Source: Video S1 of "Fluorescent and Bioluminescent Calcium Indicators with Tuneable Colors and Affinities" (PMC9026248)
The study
The authors make synthetic rhodamine-based calcium indicators (MaPCa dyes) that attach to HaloTag proteins inside cells, and test them in cell lines and in neurons.

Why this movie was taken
It tests a high-affinity dye in cultured primary rat hippocampal neurons. A virus (rAAV) makes the neurons express HaloTag fused to a green fluorescent protein, kept in the cytoplasm and out of the nucleus. They were labelled with the far-red dye MaPCa-656high AM (1 µM, no washing; the video legend prints "565", probably a typing error) and given electric-field stimulation. The matching experiment used trains of 1, 2, 5, 10, 20, 40, 80 and 160 action potentials. One fluorescence channel is shown in a black-to-red-to-yellow-to-white colour scale, apparently the dye; brighter means more dye signal, which rises with calcium. Single panel, about 335 frames. No clock or stimulus marks were seen in the first and last frames; frame interval and stimulus times are not given. The white scale bar is unlabelled (50 µm in the related figure).

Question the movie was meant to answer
Does the dye signal in these neurons change during field stimulation, and if so when, where and by how much?

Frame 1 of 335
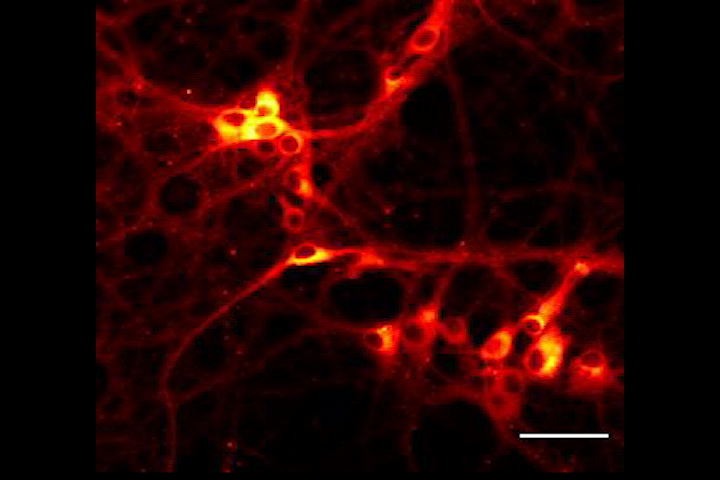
These are cultured hippocampal neurons whose cell bodies sit in small clusters, linked by long neurites that partly run together in bundles. Each infected neuron carries HaloTag in its cytoplasm, and MaPCa bound there fluoresces more strongly when it binds calcium. Somata therefore appear as bright rings around darker nuclei, which exclude HaloTag; the modest signal over some nuclei is probably out-of-focus cytoplasm.

In neurons generally, pumps and exchangers hold resting cytosolic calcium near 50–100 nM, far below the millimolar level outside. An action potential opens voltage-gated calcium channels, calcium rushes in, and buffers, extrusion and uptake into stores bring it back down over hundreds of milliseconds to seconds. Field stimulation should fire many neurons together, so longer trains should let calcium accumulate further, and a high-affinity dye should register even small trains, perhaps nearing saturation in long ones.

The network is probably near rest now, with dim neurites and most somata moderate, but one frame cannot prove it. The tight upper cluster and a few lower somata are much brighter, which could reflect more HaloTag, thicker cytoplasm, or higher calcium from spontaneous firing. Only change within the same cell can separate these, so this frame serves as a provisional baseline.

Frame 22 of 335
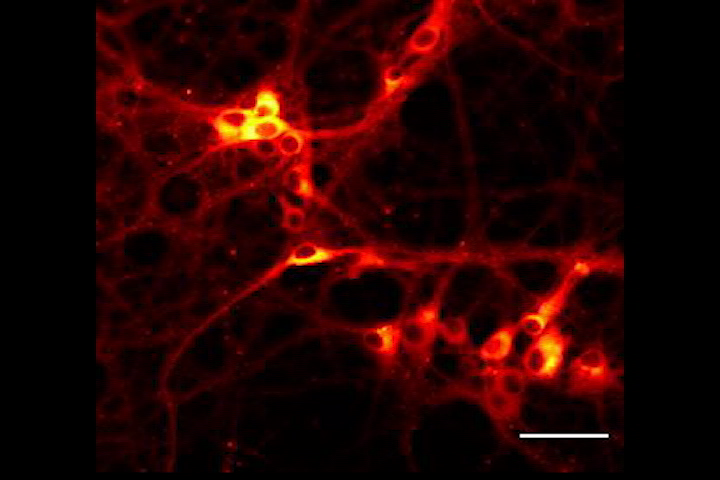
The neurons give one small shared response in this interval. At frame 13 the MaPCa signal rises in somata, neurite bundles and fine neurites within the same frame, and by about frame 16 it is back at baseline. Calcium channels opening together in many cells, as in an evoked volley, would produce this timing; pumps, exchangers and buffers would then clear a small load quickly. Averaged over the field the displayed signal rises only about 14%, by roughly 5–12% in most bright somata and slightly more in fine neurites, so it is easily missed by eye. A single spike or a very short train is the likeliest cause, but no stimulus mark confirms it.

Before and after this moment the cells hold a steady calcium level. The brightest neurons, in the tight upper cluster and among the lower somata, stay bright throughout, so more HaloTag-bound dye or thicker cytoplasm explains them better than spontaneous bursts. A slow dimming of a percent or two is shared across the field and looks more like mild bleaching than a calcium drop in particular cells.

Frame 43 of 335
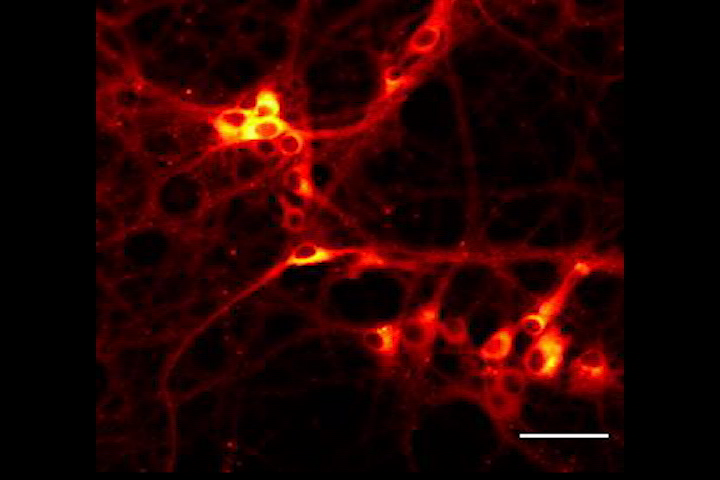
The neurons hold a steady calcium level from frame 22 to 43. No soma or neurite bundle shows a rise and decay in MaPCa signal, and nothing resembles the small shared response at frame 13. The slight further dimming, about 1% over the field and a little more in the lower-right somata, is gradual and never reverses, so mild bleaching explains it better than falling calcium.

The lack of spontaneous network bursts is informative, because cultured hippocampal neurons often fire together through their excitatory synapses. In a comparable field-stimulation assay, glutamate- and GABA-receptor blockers were added so that each response reflected the imposed spikes rather than the network (PMC3796516); that may apply here, but the movie cannot show it. The quiet most simply means that the culture is resting between stimuli. A volley as small as the one at frame 13 would be seen in the field average, though a few spikes confined to one dim cell could still be hidden.

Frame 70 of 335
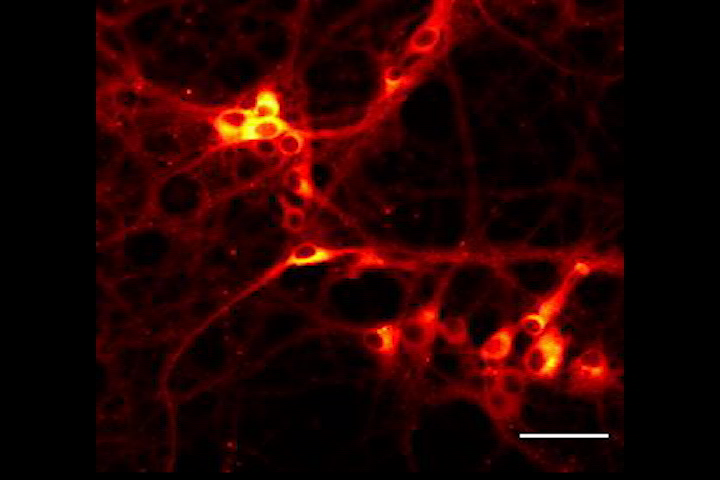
The neurons fire a second shared volley at frame 54. The MaPCa signal is flat through frame 53, rises within one frame by about 20% over the field, and decays over the next three or four frames. Fine neurites, the dim somata below the lower-right group and the small soma below the upper cluster rise by 20–25%, while the large lower-right soma and the upper cluster gain about 8–16% and the spindle-shaped neuron only a few percent. Shared timing with unequal size fits spikes opening calcium channels in many cells together, with channel density, buffering and dye load setting each cell's rise.

This response is larger than the one at frame 13 and comes 41 frames later, which fits stimulus trains of increasing length delivered at a fixed interval; the first two would then be 1 and 2 action potentials, though nothing in the movie marks them. The smooth decline shows pumps and exchangers removing a small load. By about frame 60 the cells are back at rest, and the slow shared dimming since the start is still best explained by mild bleaching.

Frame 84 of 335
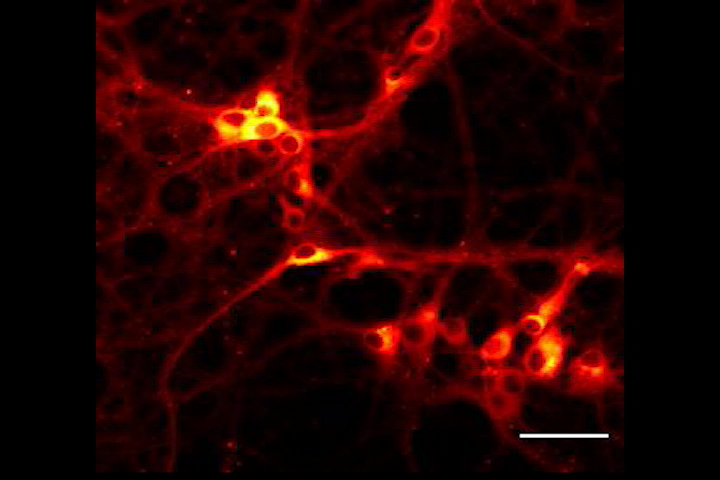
The neurons hold cytosolic calcium near its earlier level. From frame 70 to 84, no soma or neurite bundle shows a MaPCa rise and decay beyond frame-to-frame flicker, and neither the tight upper cluster nor the spindle-shaped neuron below it brightens. The lower-right somata and the field as a whole keep dimming by a percent or so, smoothly and without selecting single cells, which suits slow bleaching better than calcium leaving particular cells.

The level baseline after the volley at frame 54 shows that its calcium was fully removed, with no residue for a later stimulus to build on. The stable somata also argue against slow calcium overload, which in stressed neurons would appear as a sustained climb. The culture is most simply resting between trains; if the interval of about 41 frames repeats, another shared response should come near frame 95.

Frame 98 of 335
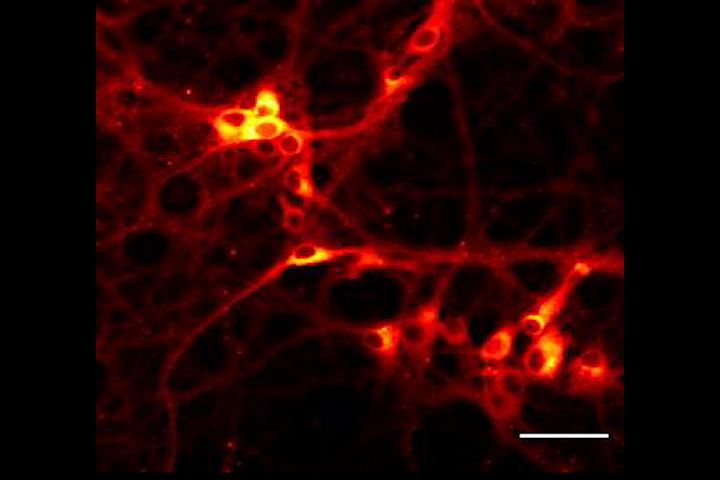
One branching arbor becomes active on its own before the whole network responds. At frames 87–88 a thin tree of neurites, converging beside the lower of the two somata in the upper neurite bundle, brightens by about 8% along branches that cross much of the culture, while its surroundings stay flat. It fades only slowly and is still about 6% up at frame 98. The restriction to one tree suggests a spontaneous discharge in a single neuron, perhaps continuing as low-rate firing; the long persistence makes this a guess.

At frames 95–96 the neurons then fire their third shared volley, 41 frames after the second. The field signal rises by nearly half. Fine neurites and the small soma below the upper cluster gain about 50–60%, the large lower-right soma about a third, and the ringed and spindle-shaped somata much less. The alternating bright lines arise because each frame interleaves two successive moments; separated in time, they trace a sharp rise and a smooth decay, as expected for calcium entry and clearance. By frame 98 about nine tenths of the rise is gone. In a doubling series this would be the 5-action-potential train.

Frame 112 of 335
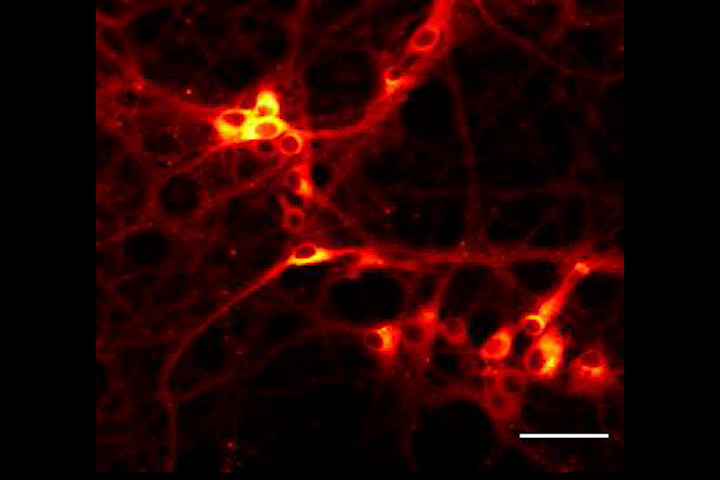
The neurons finish clearing the volley at frames 95–96 and return to calcium balance. A small tail is still measurable at frame 98 and shrinks to nothing by about frame 102 in the tight upper cluster, the lower-right somata and the fine neurites, as pumps and exchangers remove the last of the load. After that no soma, process or bundle shows a shared rise, and most cells are back at their earlier resting level, so the volley left no lasting calcium overload.

The exception is the single branching arbor that brightened at frames 87–88. It stays about 6% above its earlier level through frame 112, fading far more slowly than the evoked rise. A brief burst should have decayed as fast in this arbor as in its neighbours, so it may have kept firing at a low rate, or its dye may report a calcium level that settled at a new balance. The movie cannot separate these, but the persistence in one arbor shows that cells here can change calcium without the stimulus.

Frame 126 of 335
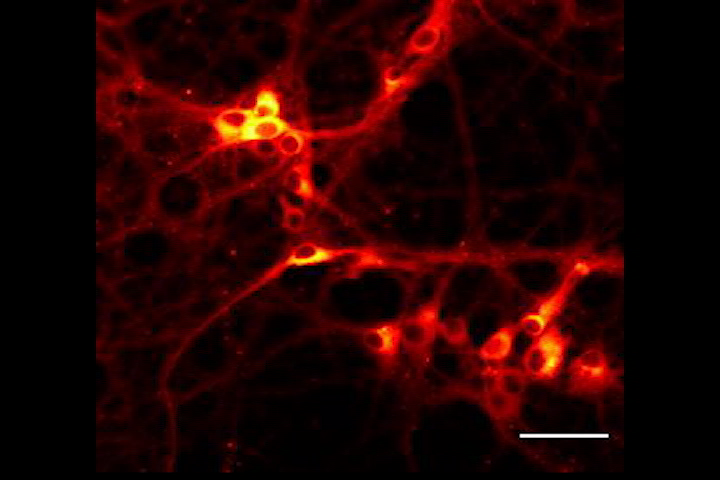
The neurons hold cytosolic calcium steady again. From frame 112 to 126, the MaPCa signal shows no shared rise and no decaying tail, and the tight upper cluster, the small soma below it and the lower-right somata vary only within frame-to-frame flicker. The arbor that brightened on its own near frame 87 remains slightly raised, by about 5–6%, and fades slowly.

The ringed somata keep their dark nuclei and sharp cytoplasmic outlines. This fits dye held covalently on HaloTag, which should neither leak out of the cell nor spread into the nucleus over this time. With dye content nearly fixed apart from slow bleaching, the flat signal most simply means that calcium entry and extrusion are balanced in each cell. The culture is probably resting between trains: a shared response as small as the one at frame 13 would show in the field average, and none does.

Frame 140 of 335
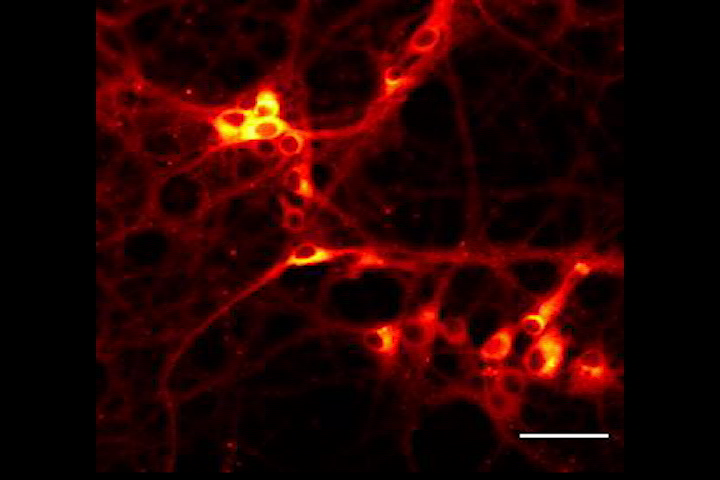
The neurons fire their fourth shared volley at frame 137. MaPCa signal is flat through frame 136, jumps by about two thirds over the field within that frame, and falls by half in about one frame. The large lower-right soma, the thick process beside it, the small soma below the upper cluster and the dim somata under the lower-right group all rise by roughly 55–60%, and fine neurites by about 80%. The dim cells only look less responsive because they start from a lower signal. The spindle-shaped neuron gains about 12% and the ringed soma about 20%, so channel density, buffering, dye load or failure to fire may limit them.

The onset comes 42 frames after the third and is larger, which fits trains of growing length at a fixed interval; this would be the 10-action-potential train, although nothing marks it. By frame 140 about a tenth or less of the rise remains, a short tail as pumps and exchangers clear the load. Growth with each step and a smooth decay make evoked calcium entry the clear reading.

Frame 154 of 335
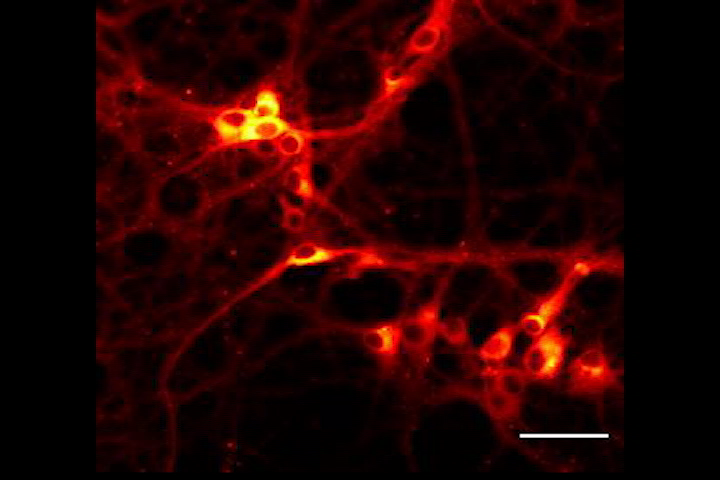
The neurons finish clearing the volley at frame 137. The large lower-right soma, the soma at the left of the lower group and the tight upper cluster are each still about 4–5% raised at frame 140 and settle to rest over the next five frames or so, as pumps, exchangers and uptake into stores remove the last calcium. From about frame 146 to 154 the signal is level, with no second shared rise.

The quiet afterwards also says something about the circuit. The volley set off no visible repeat bursts through recurrent synapses, as might be expected if glutamate receptors are blocked, though the movie cannot show that. The single arbor that brightened near frame 87 is now only about 4% above its earlier level, so that slow change is dying away.

If trains come about 42 frames apart, the same cells should respond near frame 179, and a longer train should give a larger rise and a more obvious tail.

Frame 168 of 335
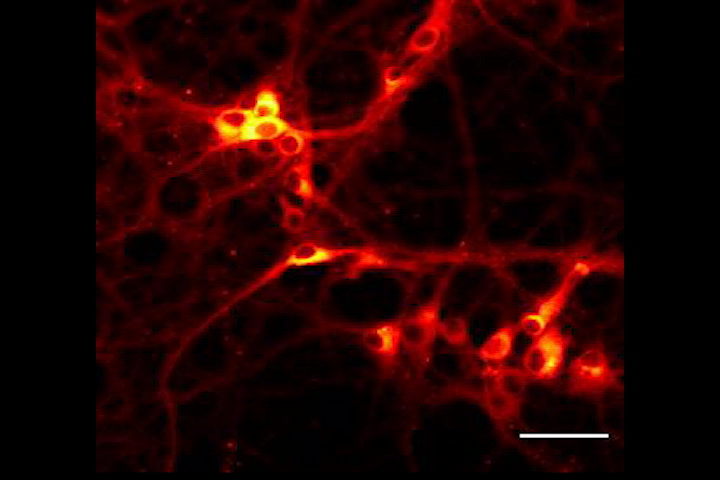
The neurons stay in calcium balance from frame 154 to 168. The tight upper cluster, the small soma below it and the lower-right somata keep their MaPCa signal within frame-to-frame flicker, and no bundle or fine neurite shows a transient in any frame. The spindle-shaped neuron may sit a percent or two higher than before, too little to interpret. The large lower-right soma is about a tenth dimmer than at the start, a slow loss shared by several neighbours, which suits bleaching better than calcium loss.

About 30 frames after the volley at frame 137, the cells that rose most show no raised baseline. Pumps, exchangers and store uptake have removed its calcium without leaving a clear residue for the next train to build on, so the next response should start from rest. Four shared responses 41–42 frames apart predict that response near frame 179.

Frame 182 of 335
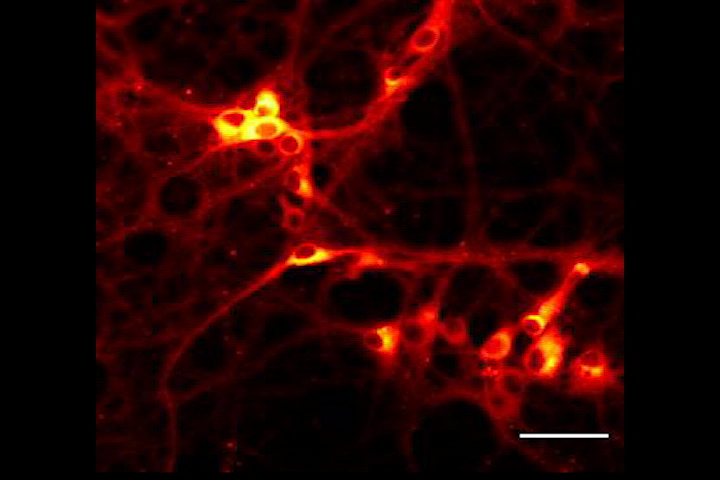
The neurons fire their fifth shared volley at frames 178–179, when the earlier spacing predicted one. MaPCa signal is flat through frame 177, then roughly doubles over the field. The large lower-right soma, the thick process and its tip, the left lower soma and the far-right soma rise by about 80–100%, and the fine neurites and the dim somata under the lower-right group by more than 120%. The spindle-shaped neuron, bright at rest, gains only about 17% and the ringed soma about a quarter, so they fired less, admit less calcium or buffer it more strongly.

The alternating lines again hold two successive moments of one smooth rise. The signal falls by half in about one frame, but by frame 182 the field still keeps 7–9% of its rise, and the left lower soma, the thick process and its tip stay visibly brighter. A longer train probably brought in more calcium than pumps and exchangers clear in a few frames. In a doubling series this would be the 20-action-potential train.

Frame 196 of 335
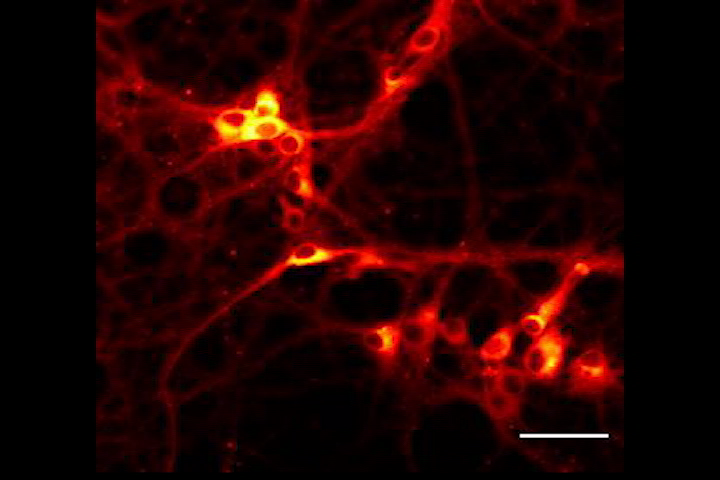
The neurons finish clearing the calcium load from the volley at frames 178–179 and return to balance. The left lower soma, the upper cluster, the thick process with its tip and the large lower-right soma are all 5–15% raised at frame 182; they lose most of this by frame 186 and are nearly level by frame 196. No new shared rise appears, and the spindle-shaped neuron, which rose little, holds steady.

A fade that starts fast, then slows, and is largest in the cells that had brightened most fits pumps, exchangers and store uptake removing calcium better than bleaching, which would dim cells steadily. The tip of the process and the left lower soma keep the largest excess at frame 182, so they probably took in more calcium or extrude it more slowly, unless the dye's own slow release sets the pace. The left lower soma and the far-right soma settle a few percent above their level before the volley. If the 42-frame spacing holds, the next volley is due near frame 220.

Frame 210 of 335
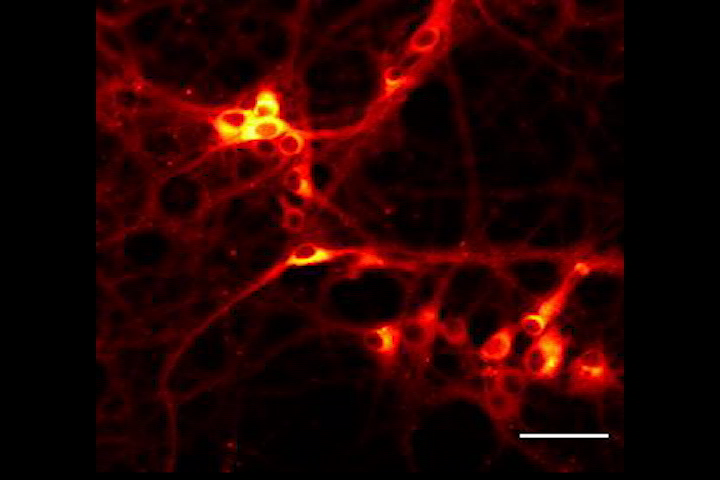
The neurons keep cytosolic calcium in balance from frame 196 to 210. The tight upper cluster, the thick process, the large lower-right soma and the finest neurites hold their MaPCa signal within frame-to-frame flicker, and no single frame shows a shared transient.

Thirty frames after the volley at frames 178–179, the process that kept a tail shows no further fall, so its pumps, exchangers and stores have finished clearing the load. The ringed soma beside the upper cluster stands out in another way: its cytoplasm is about 5% brighter than during the first hundred frames, while the dim tissue beside it is unchanged. Calcium at rest may be creeping up in this cell; brightening cannot come from bleaching, though the change is small.

The quiet fits the suggested spacing, under which the next train is due near frame 220. If trains are doubling, that volley should bring a larger rise and a clearer tail, unless the high-affinity dye is nearing saturation.

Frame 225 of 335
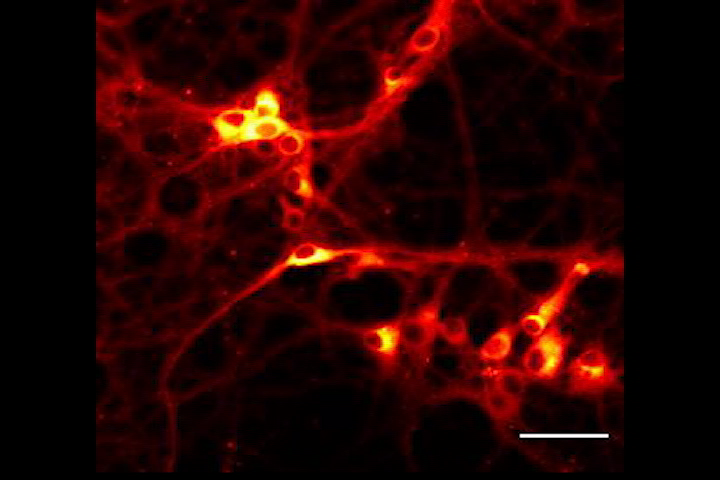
The neurons fire another shared volley, the largest so far, on schedule at frame 220. MaPCa signal is flat through frame 219, then rises to about two and a half times its resting value over the field, and to nearly three times in the fine neurite mesh, where dim processes now stand out. Spikes probably invaded these processes and opened calcium channels along them. The spindle-shaped neuron, which gained little in earlier volleys, now rises by about half; the ringed soma rises least, by roughly a third. They may have needed more spikes, or buffer and extrude calcium more strongly.

The growth fits a longer train, possibly 40 action potentials. Half the rise is gone in about one frame, but the left lower soma, the upper cluster and above all the spindle-shaped neuron stay clearly raised at frame 225. Pumps, exchangers and stores are still working through these larger or slower-clearing loads. The upper cluster and several lower somata approach the top of the display scale, so their true peaks are underestimated.

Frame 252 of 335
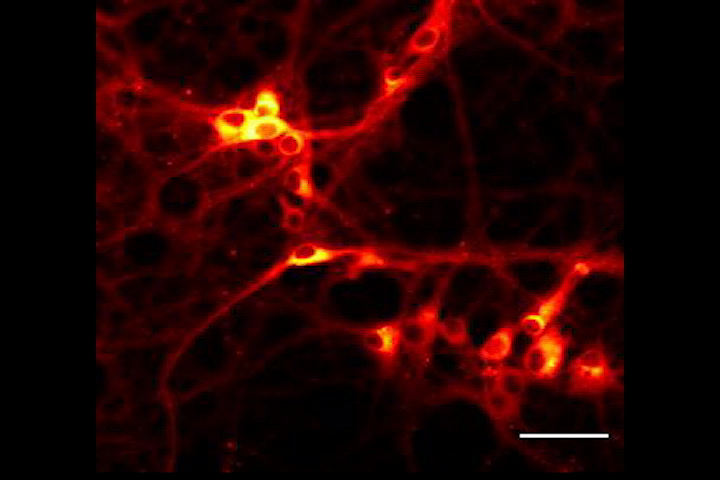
The neurons finish clearing the calcium load from the volley at frame 220. The spindle-shaped neuron is the slowest: it had needed about four frames to lose half its rise, against one or two in most cells, and it is still well raised at frame 225 before fading to near its resting level by about frame 234. The bright soma at the left of the lower group follows a similar but faster course. The upper cluster, the large lower-right soma and the thick process lose smaller remainders over the same early frames.

A fall that is early, then stops, and differs between cells fits pumps, exchangers and store uptake removing calcium; bleaching would continue and be shared. The slow cells probably took in more calcium or extrude it more slowly, although dye nearer saturation would also prolong the tail.

Recovery is not quite complete everywhere. At frame 252 the left lower soma, the spindle-shaped neuron, the small cell body beside it and the ringed soma remain about 4–9% above their level before the volley, a small rise in resting calcium rather than overload. With volleys about 42 frames apart, the next is due near frame 261.

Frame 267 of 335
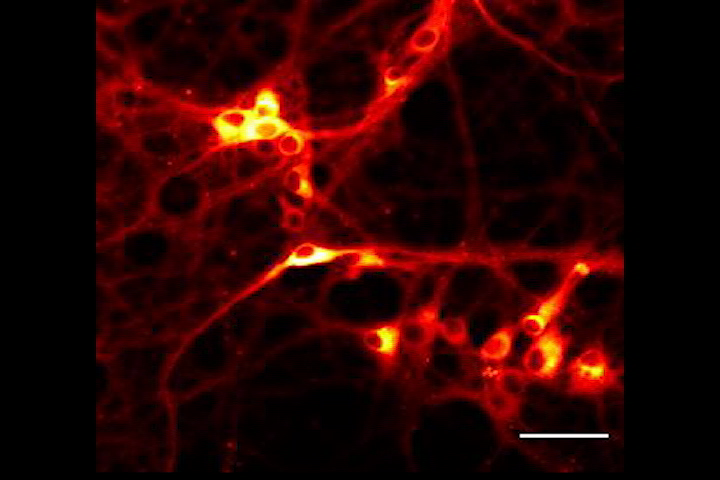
The neurons fire a still longer shared volley, probably the 80-action-potential train if trains double. MaPCa signal is flat through frame 258, climbs through frame 259, peaks at frames 260–261 and is already falling by frame 262. The rise is spread over about two frames, longer than before, which suggests that spikes kept opening calcium channels for longer. Yet in fine neurites too dim to reach the top of the display scale the peak is only a few percent above that at frame 220. Calcium entry may have come into balance with removal, or the high-affinity dye may be nearing saturation there.

Several dim somata do grow further, and the spindle-shaped neuron rises by nearly half or more and falls very slowly, keeping most of its rise at frame 267. The left lower soma also retains calcium, while a dim soma to its right has recovered about nine tenths. A long process at the upper right has dropped quickly from its peak but settles at about one and a half times its earlier level. Clearance therefore differs strongly between cells. The upper cluster and large lower somata reach the top of the scale, so their peaks cannot be judged.

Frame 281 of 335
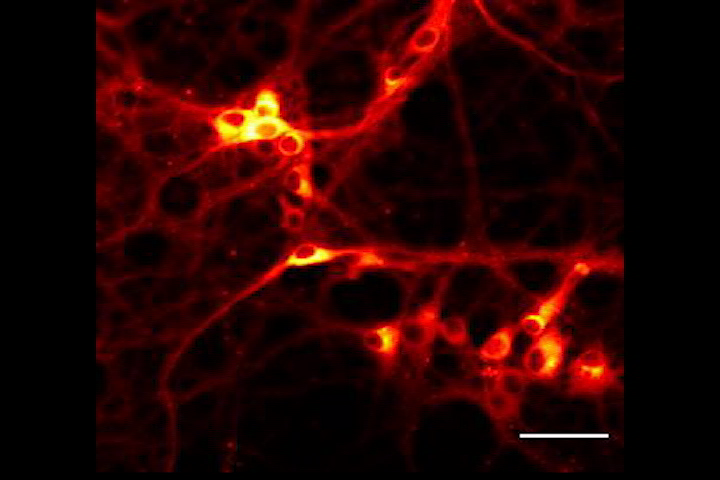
The neurons clear what remains of the calcium from the strong volley at frames 259–261, each at its own pace. From frame 267 to 274 the soma at the left of the lower group, the far-right soma, the cell body beside the spindle-shaped neuron and the tip of the thick process lose most of their remaining excess MaPCa signal. The spindle-shaped neuron lags: it falls throughout the interval and is still about 10% above its earlier level at frame 281. Its long, nearly straight decline could mean slow extrusion, calcium released slowly from mitochondria, or dye so close to saturation that falling calcium hardly shows at first.

Two structures do not recover. The long upper-right process falls no further, staying at about one and a half times its level at frame 252, and the ringed soma beside the upper cluster climbs by a few percent while its surroundings fade. A rise between trains cannot be leftover clearance or bleaching; resting calcium is probably creeping up in that cell. The left lower soma also stays nearly a tenth above its earlier baseline. Most other cells are nearly level, and the next volley would be due near frame 302.

